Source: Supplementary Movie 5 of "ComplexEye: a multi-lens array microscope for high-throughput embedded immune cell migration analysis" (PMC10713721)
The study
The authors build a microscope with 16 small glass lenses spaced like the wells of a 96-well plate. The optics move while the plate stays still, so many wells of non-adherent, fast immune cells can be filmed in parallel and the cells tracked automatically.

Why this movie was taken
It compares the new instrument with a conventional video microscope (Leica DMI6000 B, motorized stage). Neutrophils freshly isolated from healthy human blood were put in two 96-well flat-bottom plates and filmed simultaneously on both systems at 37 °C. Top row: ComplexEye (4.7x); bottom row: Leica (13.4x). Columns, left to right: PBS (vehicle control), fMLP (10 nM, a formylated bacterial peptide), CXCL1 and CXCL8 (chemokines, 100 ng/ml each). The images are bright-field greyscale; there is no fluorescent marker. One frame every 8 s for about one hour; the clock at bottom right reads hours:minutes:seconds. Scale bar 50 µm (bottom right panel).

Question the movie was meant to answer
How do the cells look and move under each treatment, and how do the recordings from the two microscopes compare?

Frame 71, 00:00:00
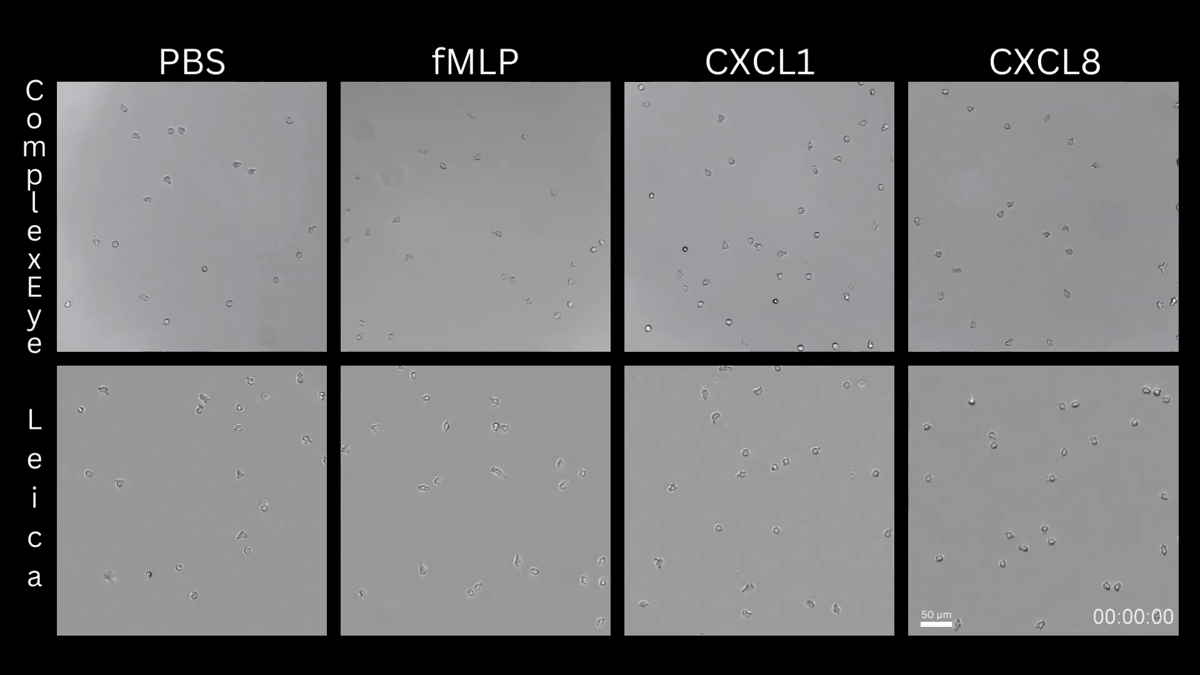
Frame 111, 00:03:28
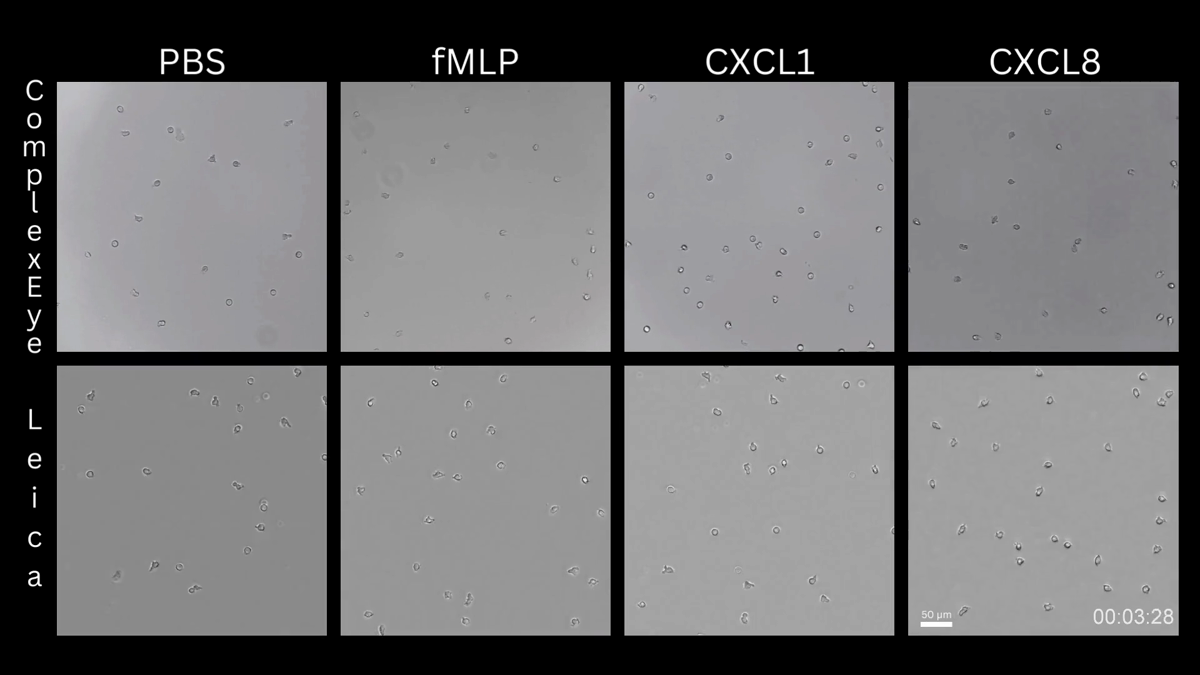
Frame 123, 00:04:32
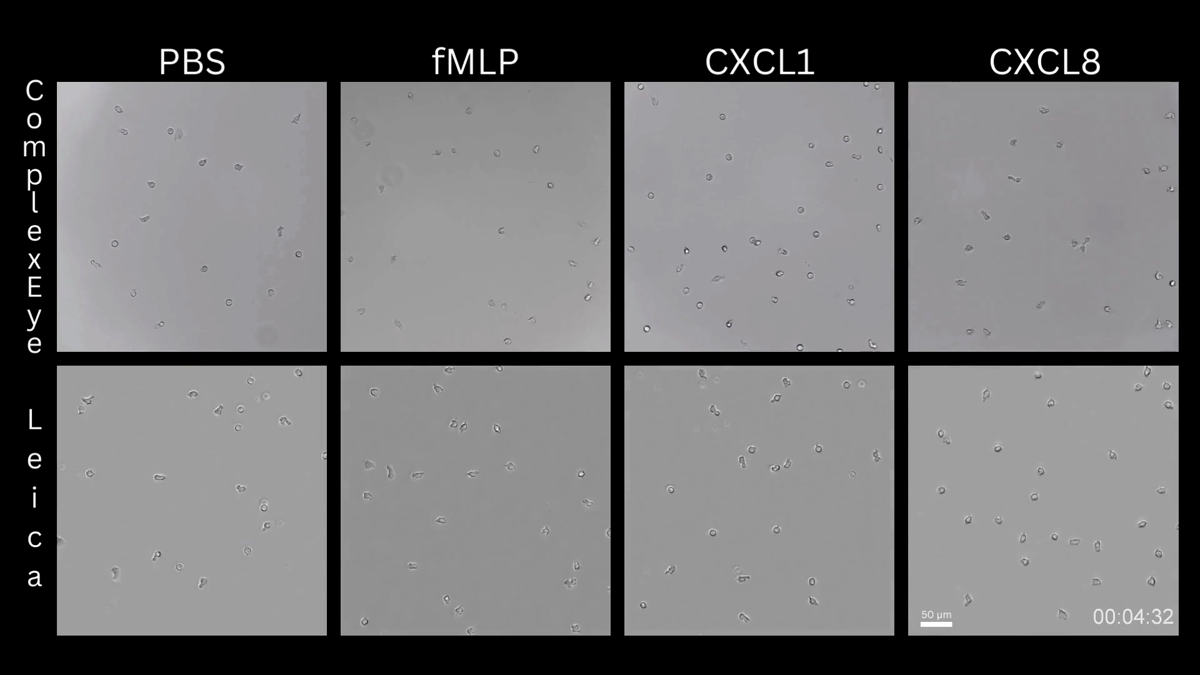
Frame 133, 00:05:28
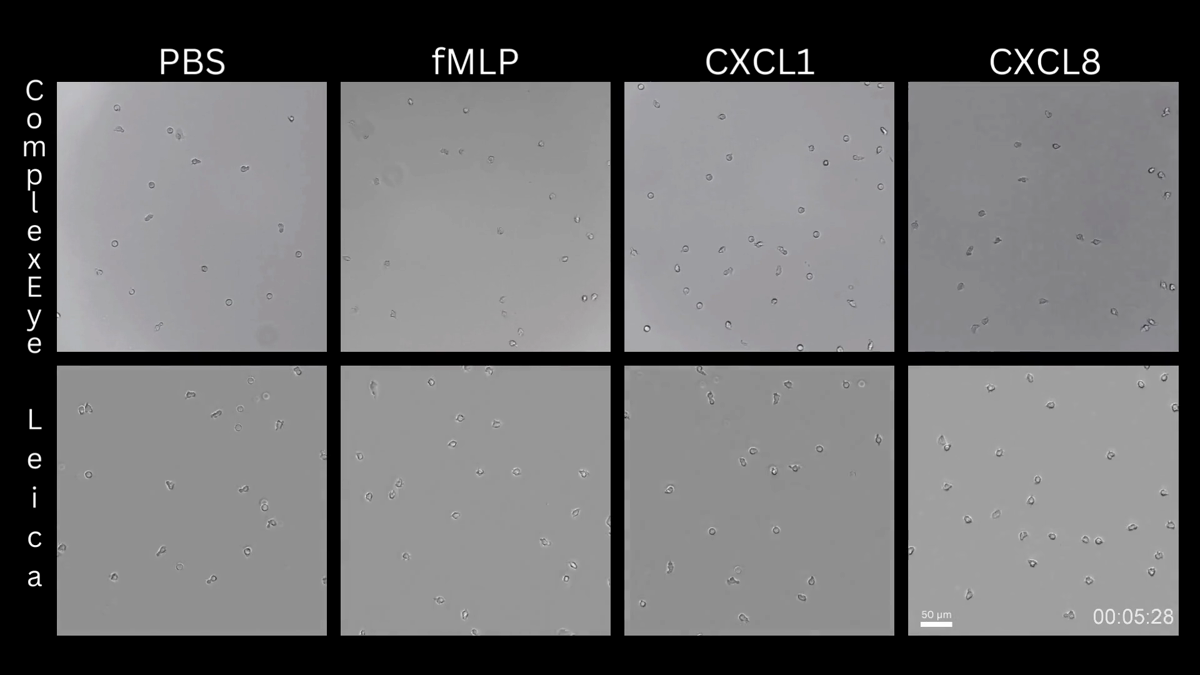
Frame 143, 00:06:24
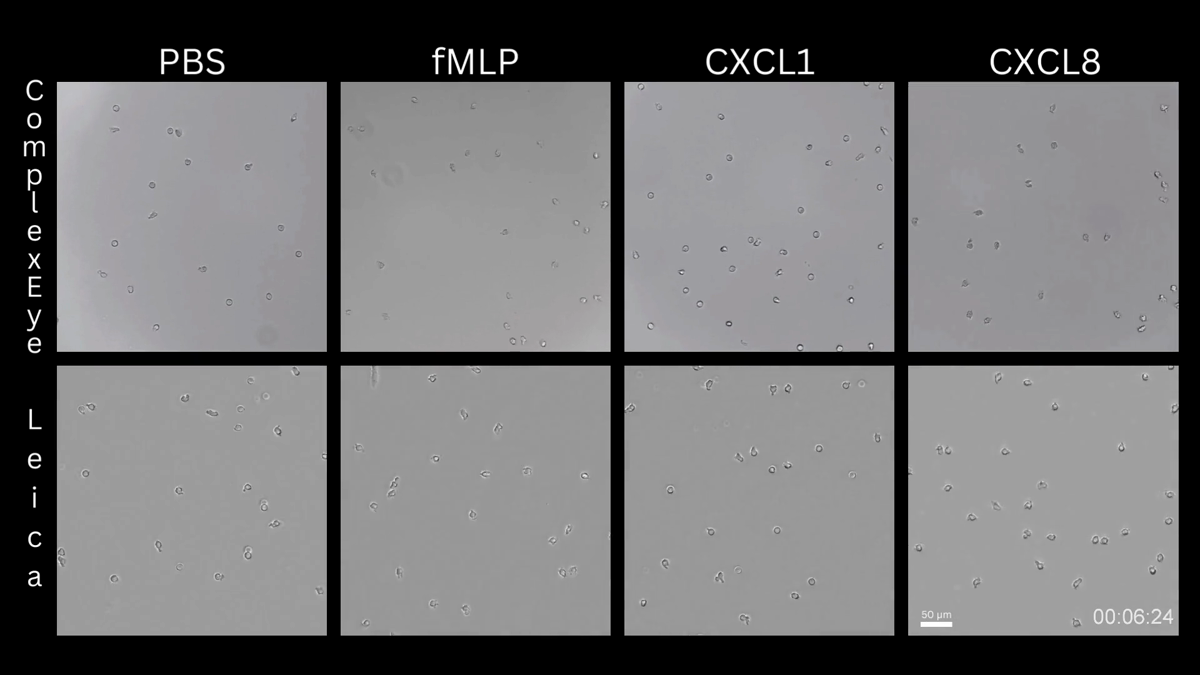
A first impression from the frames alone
Some faint rings mark where a cell sits at another time, so they need not be resident cells. Seen: until about frame 285 a sharp round cell sits beside a pale ring. Around frames 300-319 a cell lies between or over the two sites. From about frame 339 to the end the sharp cell occupies the former ring site and a pale ring marks the old site. Known: subtracting a time average leaves an inverted ghost at any spot occupied for much of the recording. Inference: the early ring was the ghost of a future resting place. This weakens several of my notes, which read rings as dimmed resident cells, including cells that 'overlap a ring' or 'stir and return'. It may also explain why Leica PBS and CXCL1 look livelier.

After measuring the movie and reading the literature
Pale rings are subtraction ghosts of parked cells
In the conventional-microscope half of this movie, many pale rings are not cells but inverted after-images and before-images, left because something very like the whole hour's average picture was subtracted from every frame, a step that also fades cells that stay put.

The raw Leica stacks, the decisive check, were not available; who processed the frames, and how, is therefore inferred.

Neutrophils in an unstimulated or CXCL1 well often park for minutes before crawling on. In the Leica half of this movie, parking leaves a mark that looks like biology but is not.

In the CXCL1 well one round cell sits beside a pale ring until about frame 290. It moves some 15 pixels, pauses over the ring's edge, and settles on the ring by about frame 331. While it is in between, pale rings mark both resting places; afterwards only the abandoned one is marked. The rings are photographic negatives of the cell. The observation is confirmed.

The reader's explanation holds for well-occupied sites. Subtracting the hour's mean should leave a negative cell at an empty site, scaled by the fraction of the hour it was occupied. The pair fits (0.35 vs 0.33; 0.55 vs 0.58), and 33 Leica sites give r 0.985. Clear reversal is seen at 13 of 13 Leica sites occupied more than 15% of the hour but at only 1 of 22 below that; all 35 have the right sign, against 31 of 55 in ComplexEye, about chance. All 13 lie in CXCL1 and PBS. CXCL8 has none and fMLP could not be tested, though all four Leica wells have unusually flat time means. Imposing mean subtraction on the four ComplexEye panels reproduces the law (slopes 0.99-1.03); a median does not.

Against a perfect mean: low-occupancy ghosts are 0.40 of the predicted strength, and a simulated compression loss yields only 0.66. A related whole-recording reference is not excluded. A cell footprint cannot explain rings that precede arrival.

Not every ring is empty. Of three persistent rings examined, two flip polarity during the hour, as expected of a resident nearly cancelled by its own average; one is ambiguous. Ring-based events need rescoring site by site.

Stationary cells should fade. In simulation detected cells fall from 31.1 to 19.3 per frame in CXCL1 and 17.1 to 14.4 in PBS. Real Leica liveliness was not measured.

The paper's text as read mentions no subtraction, and Supplementary Fig. 2 shows unprocessed Leica specks. Fig. 3a puts Leica percent moving below ComplexEye, while the reviewer-only plot, as labelled, puts it above; whether numbers were affected cannot be told. Ghosts of this general kind are known in video analysis. This is an artefact and a caution, not new biology.

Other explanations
1) Two resident cells, one dimmed (the reader's refuting case): about 2% for this pair. Against: one cell travels, both sites show reversed rings while it is between them, amplitude follows occupancy. For: it probably does hold for at least 2 other rings.
2) Membrane or matrix footprint: <1% for the pair. Against: site 2 and (727,423) show rings before any cell arrives. For: it could explain site 1 alone.
3) Running-average or previous-frame subtraction, codec persistence: about 2%. Against: constant amplitude for tens of minutes and presence before arrival.
4) Whole-recording median, trimmed or sparse-frame background: about 10%. For: low-occupancy ghosts are weaker than a full mean predicts, and Leica CXCL8 slope is 0.33. Against a pure median: clear, proportionate ghosts at 13 of 13 sites above 0.15 occupancy, most below 0.5; simulation slopes 0.53 and 0.13. A mean over a subset of frames is not excluded. A first-frame reference is excluded by ghosts at future sites.
5) Optical reflection of the cell: <1%. Against: the ring stays fixed while the cell moves.

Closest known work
Nearest opened: PMC7472150, ghosts in background-subtracted surveillance video where a formerly static object leaves. Same: a false object at a once-occupied spot. Differs: adaptive sample-based model, not a whole-recording average that also gives ghosts before arrival. What is left as new: only that this artefact is present, undeclared, in one row of this movie.
PMC7359613 (opened): same group's assay on the same Leica model, tracked with MetaVi ACAS; passages read mention no subtraction or ghosts. A possible, unproven route.
PMC2858025 (opened): automated tracking by entropy segmentation; passages read have no such ghosts.
PMC10713721: source paper. Searches in checks gave no report in neutrophil movies; a limited search.

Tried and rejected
- First site test picked sites by ghost strength with fixed thresholds; its points scattered well above the line at low occupancy, contrary to the law. Judged selection and passing-halo bias; replaced by sign-agnostic sites.
- Energy-based site test: Leica slopes only 0.32 PBS, 0.41 CXCL1, 0.34 CXCL8, with no site above 0.25 occupancy; non-zero slopes in ComplexEye fMLP (0.32, n=7), M7 R1F4 (0.98, n=6), M6 PBS (0.62, n=12) and M4 (0.16, n=5). It labels the stronger state as the cell, so strong ghosts are mislabelled and jittering cells split. Not relied on, but it is evidence that site fits can give false slopes; the flatness test and the simulation were added for that reason.
- Leica CXCL8 alone: slope 0.33, r 0.67, no ghost above 1.5.
- Dead-zone simulation only partly explains the low-occupancy deficit.
- Footprint, median, running-average and optical explanations: see rivals. Frames before 71 are a static opening section, excluded.

